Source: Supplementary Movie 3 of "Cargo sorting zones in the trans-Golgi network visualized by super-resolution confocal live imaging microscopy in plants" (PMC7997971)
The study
The authors use fast, high-resolution spinning-disk confocal microscopy (SCLIM) on living Arabidopsis thaliana roots to map proteins of the trans-Golgi network (TGN), the compartment that sorts proteins bound for the plasma membrane or the vacuole, and to follow them over time.

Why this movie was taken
It is one of the time-lapse recordings comparing an adaptor protein complex with clathrin. The plant is a transgenic line with no drug treatment; the cell is an epidermal cell in the elongation zone of the primary root, 7 days after germination. Green is AP1M2-GFP, the µ-subunit of the adaptor complex AP-1, which helps pack cargo into vesicles. Magenta is CLC2-mKO, clathrin light chain 2, part of the clathrin coat. Overlap looks white. No separate TGN or Golgi marker is shown. Single panel: each frame is a deconvolved 3D reconstruction of a z-stack (2–3 µm deep), with X/Y axis arrows. Eight frames, about 3.1 s apart, clock 0.0 to 21.7 s. Scale bar 1 µm.

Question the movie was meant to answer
How are the AP-1 and clathrin signals arranged relative to each other, and how does each behave over time?

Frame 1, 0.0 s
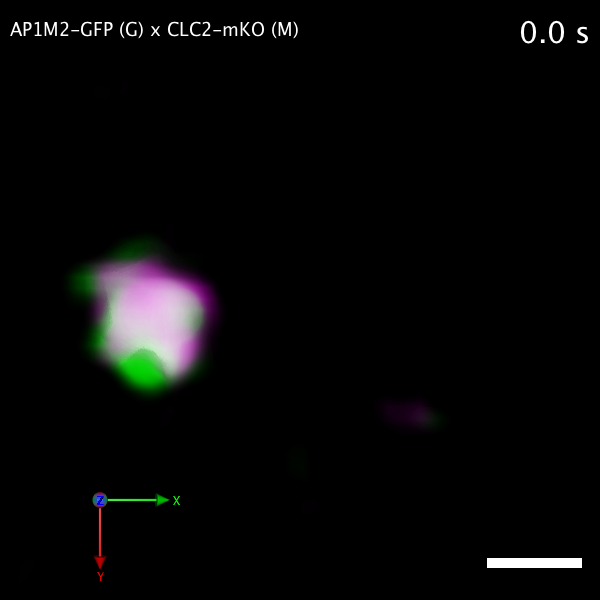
In this elongating root epidermal cell, two parts of one sorting machine are being followed at what is probably a single TGN, although no TGN marker is shown to confirm it. From other work, the small GTPase ARF1 recruits AP-1 from the cytosol to TGN membrane. Its µ subunit, tagged here as AP1M2, recognises tyrosine-based signals in cargo tails, and the complex recruits clathrin, whose light chain is CLC2. The coat bends the membrane into a vesicle, then disassembles so its parts can be reused. An elongating cell depends on this traffic to supply its plasma membrane and vacuole. The movie tests whether adaptor and clathrin occupy the same membrane, and whether they arrive, move and leave together.

At the start, both proteins are concentrated on one body about 1.5 µm across and share most of it, as expected if AP-1 is recruiting clathrin there. The match is incomplete: AP1M2 dominates a bright knob at one end and several weaker peripheral lobes, while CLC2 extends beyond it along parts of the opposite edge. The lobes may be membrane with adaptor but little clathrin, or budding sites; one time point cannot tell. Shared signal could also include domains stacked in depth. A much fainter structure carrying both markers lies about 3 µm away.

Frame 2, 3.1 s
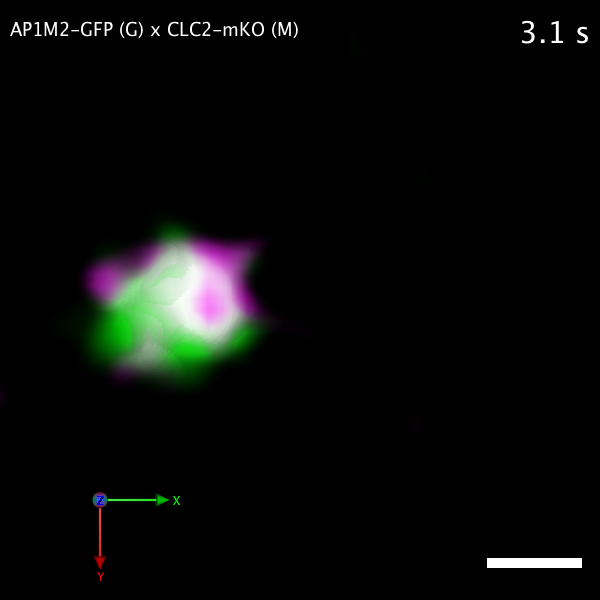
AP-1 and clathrin stay on the same body but are now less evenly mixed, so the coat is organised into zones that can change within about 3 s. The clearest zone is a compact focus on one side where AP1M2 dips to roughly half its level in the surrounding rim while CLC2 stays evenly high; clathrin there carries less adaptor, rather than being more abundant than nearby. AP1M2 dominates several patches around the opposite side and lower edge, replacing the single bright knob. A small CLC2-rich lobe has appeared near where a weak AP1M2 lobe stood, and CLC2 also forms pointed extensions beyond the shared core.

The body has widened to nearly 2 µm, with its area up by almost half, but shifted by only about 0.3 µm, so slow drift alone does not explain the new pattern. Both signals grew with the area while their average brightness changed little, as expected if a flattened body turned face-on or more of it entered the imaged depth; membrane remodelling and local coat exchange probably add to this. The lobe swap need not mean clathrin replaced AP-1 there, and no vesicle visibly detaches. The faint neighbour has almost vanished, through coat loss or movement out of the imaged depth.

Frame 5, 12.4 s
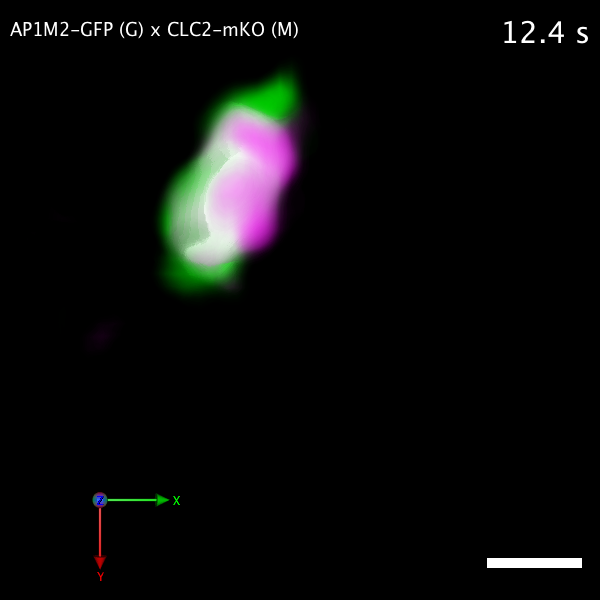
The adaptor and clathrin have travelled together in a sudden run after a pause, so they most likely sit on one mobile membrane compartment. Its centre stayed within about 0.2 µm from 3.1 to 9.3 s, then moved about 1.5 µm by 12.4 s, near 0.5 µm/s. Its projected area barely changed across the jump, which supports its being the same body. In other plant cells Golgi bodies and carriers average 0.6–1.5 µm/s and slow when myosin XI is inhibited [PMC4591342]. Stop-and-go movement would fit a compartment engaging myosin on actin, but a burst of streaming cytoplasm could look the same.

The coat zones kept changing before the run. At 6.2 s CLC2 dominated nowhere and nearly all of it lay on AP1M2-bearing membrane. At 9.3 s a CLC2-rich point stood at one end and AP1M2 dominated the other. By 12.4 s the body had narrowed and lengthened to about 2.6 µm, and the polarity had changed sides: CLC2 dominates one long flank, AP1M2 the opposite flank and both ends, with a shared band between. Because the bias reversed, a fixed channel offset cannot explain all of it, and no side has been lasting clathrin territory. Rolling of the compartment or exchange of coat could produce this.

The separate CLC2 lobe was gone by 6.2 s; it may have merged, uncoated or detached, unseen. Pulling by motors could explain the stretching, as could tilting of a flattened body.

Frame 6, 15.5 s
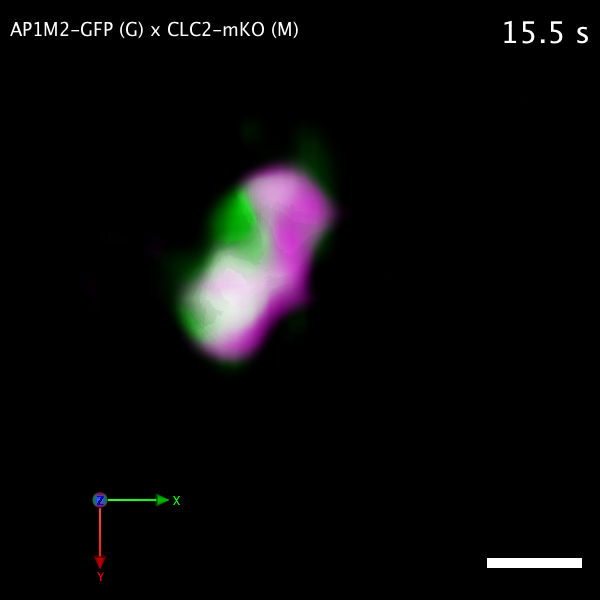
The compartment has turned back and slowed, with adaptor and clathrin still travelling together: its centre moved about 0.8 µm in 3.1 s, near 0.25 µm/s, about half the speed of the run before it and in a largely opposite direction. A steady one-way stream would not reverse it like this; a change of actin track or motor, a tether pulling back, or an eddy in the cytoplasm could, and none of these is labelled.

Clathrin still dominates the same long flank, and AP1M2 keeps an almost clathrin-free patch on the opposite flank, so this side-to-side segregation has lasted through the reversal. The AP1M2-rich ends have not: CLC2 now covers the trailing end and rims the leading one, with only a faint AP1M2 wisp behind. AP1M2 now covers less of the body while CLC2 holds its total signal, so about a third of the clathrin-bearing area shows little adaptor. AP-1 may have dissociated there or left on small carriers, or the body may have rolled; movement during each z-stack could also distort its outline.

Shared coat is now concentrated in the leading half, joined by a slight waist to the CLC2-rich trailing half. The waist could mark separating membrane domains, but the halves remain connected, so fission is not shown.

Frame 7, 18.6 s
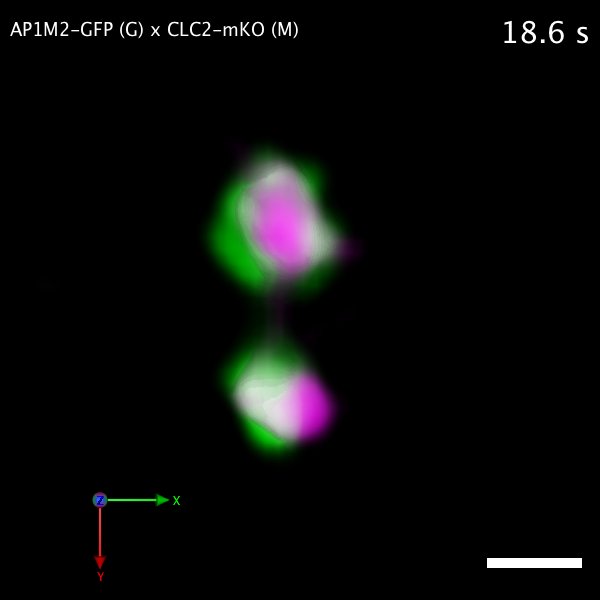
The compartment has pulled apart into two bodies, each keeping both AP-1 and clathrin, so adaptor and coat were shared out rather than sorted away from each other. The leading half moved on about 1.1 µm in 3.1 s, near 0.35 µm/s, while the trailing half barely moved; the earlier waist may have been the start of this separation. A very faint strand with weak AP1M2 and CLC2 still spans the roughly 0.5 µm gap. It may be a stretched membrane tubule with little coat, or residual blur, so complete fission is not shown.

At about 1.5 and 1.0 µm² in projection, both bodies are far larger than a clathrin-coated vesicle, so this is probably TGN fragmentation, perhaps with a motor pulling one part against a tethered remainder. In a companion recording from the same study, membrane marked by the TGN protein SYP61 stretches, narrows and separates through a similar thin bridge, so such divisions do occur in these cells. The trailing body is now the larger, although the leading half carried more coat just before, so material was redistributed across the waist or the bodies turned. Two overlapping TGNs parting would look similar, which weakens the earlier single-compartment reading.

The leading body keeps CLC2 on its original side and AP1M2 opposite. In the trailing one, AP1M2 now borders a CLC2-rich centre on several sides, through rotation or renewed AP-1 recruitment.

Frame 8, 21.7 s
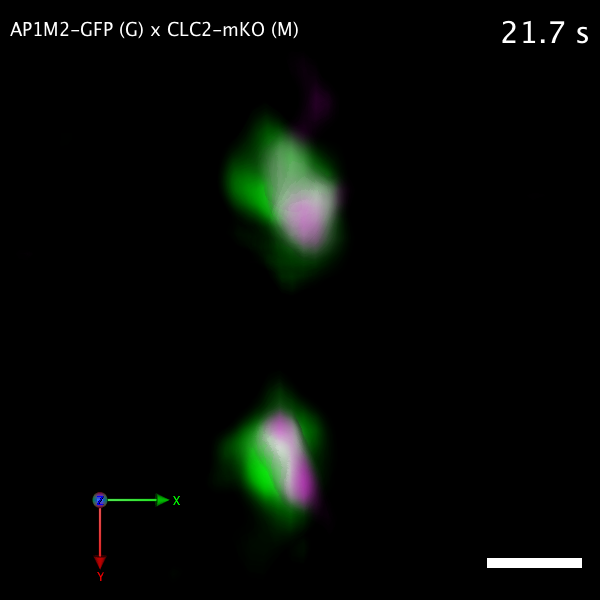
Clathrin signal has dropped by about half on both bodies in one 3.1 s interval, while AP1M2 fell by only about 15 to 25%, leaving nearly half the adaptor-bearing area without strong clathrin. CLC2 had been steady over the preceding frames, so gradual bleaching is unlikely. Clathrin may be leaving before AP-1; in yeast, AP-1 accumulates during clathrin's decay phase at the TGN [PMC6703704]. The bodies moving partly out of the imaged depth could also dim them, and with no later frame the loss cannot be called lasting.

The two bodies are moving apart, which makes complete separation more likely. The faint strand is gone, the gap has more than doubled to over 1 µm, and the leading body has moved on about 0.65 µm, slowing to near 0.2 µm/s. The trailing body has shifted almost 0.4 µm the opposite way, perhaps by recoil from a broken tether or on its own track. Faint AP1M2 points facing across the gap could be retracting membrane, though an uncoated tubule would be invisible, and two TGNs parting remains possible.

In the leading body, CLC2 has narrowed to a band with AP1M2 now on both sides, so the one-sided polarity was not permanent. In the trailing one, the CLC2-dominated centre has become mostly shared as clathrin faded. A faint CLC2 wisp on its side away from the gap lacks visible AP1M2, possibly departing clathrin-coated membrane, but no detachment is seen. Overall, AP-1 and clathrin travel together while occupying overlapping, shifting zones.

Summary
At the TGN of an elongating root cell, ARF1 is known from other work to recruit AP-1, which gathers cargo and recruits clathrin so that coated vesicles can form [PMC6627992]. Here AP1M2 and CLC2 shared most of one body, probably a TGN, at 0.0 s. By 3.1 s they had rearranged into zones, including a focus with high CLC2 where AP1M2 dipped. The body stayed almost in place until 9.3 s while its zones kept shifting, then jumped about 1.5 µm by 12.4 s, lengthening as it went. By 15.5 s it had turned back and slowed, ending about 1 µm from its 3.1 s position, with a waist. Actin-myosin transport or moving cytoplasm could have carried it. At 18.6 s there were two bodies with a faint strand between them, and at 21.7 s they were over 1 µm apart with no visible link. Both kept adaptor and clathrin, but in the last frame clathrin signal fell by about half and AP-1 much less. Either one TGN divided or two overlapping TGNs parted. No vesicle was clearly seen budding.

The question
The movie answers this partly. The arrangement is fairly clear: AP-1 and clathrin share a body, and about 70 to 98% of the area with strong CLC2 also has strong AP1M2, yet each dominates its own areas in most frames (such as 0.0, 3.1 and 15.5 s). This differs from a companion recording of AP-4, whose signal lies mostly beside clathrin and where a clathrin-bearing body appears to leave the AP-4-bearing one. A review of Arabidopsis work likewise places AP-1 and clathrin in one TGN zone and AP-4 in another [PMC9096111]. Joint movement is also clear, since both travelled with the body and both were present on each product (15.5 to 21.7 s). Within it, the zones shifted between frames: the CLC2-rich side at 9.3 s was opposite to that at 12.4 s, and the later one-sided polarity gave way to a CLC2-rich band or core bordered by AP1M2 (18.6 and 21.7 s). The order of arrival is not shown. The last frame hints that clathrin leaves before AP-1, but it is one interval, the bodies may be rotating or changing depth, channel offset is possible, and neither protein is seen through a complete cycle.

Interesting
CLC2 halved on both bodies between 18.6 and 21.7 s, after staying steady, while AP1M2 fell by only about 15 to 25%. This may be clathrin release ahead of the adaptor; in yeast, AP-1 accumulates during clathrin's decay phase [PMC6703704]. Confidence is low to moderate, because movement out of the imaged depth could also dim the bodies. Longer, deeper stacks with a membrane marker would test it.

The faint strand at 18.6 s, followed by AP1M2 points facing the gap, could be a membrane tubule that broke and retracted. Division is supported by a companion recording in which SYP61-marked TGN membrane separates through a similar bridge, while the combined area and signal before and after separation differ here by only about 10%, too little to tell fission from two TGNs parting. Confidence is low to moderate. Faster imaging with a membrane marker would show it, and latrunculin B or myosin mutants would test whether actin-based pulling is needed.

CLC2 is dominant in some areas, and a faint CLC2 wisp extends from one body at 21.7 s. Clathrin may remain there after AP-1 leaves, or work with other TGN clathrin adaptors such as the ENTH proteins EPSIN1 and MTV1 [PMC9828777]. Confidence is moderate for the areas and low for the wisp. Bead-corrected imaging with swapped fluorophores, EPSIN1 and MTV1 markers and ap1m2 mutants would test this.

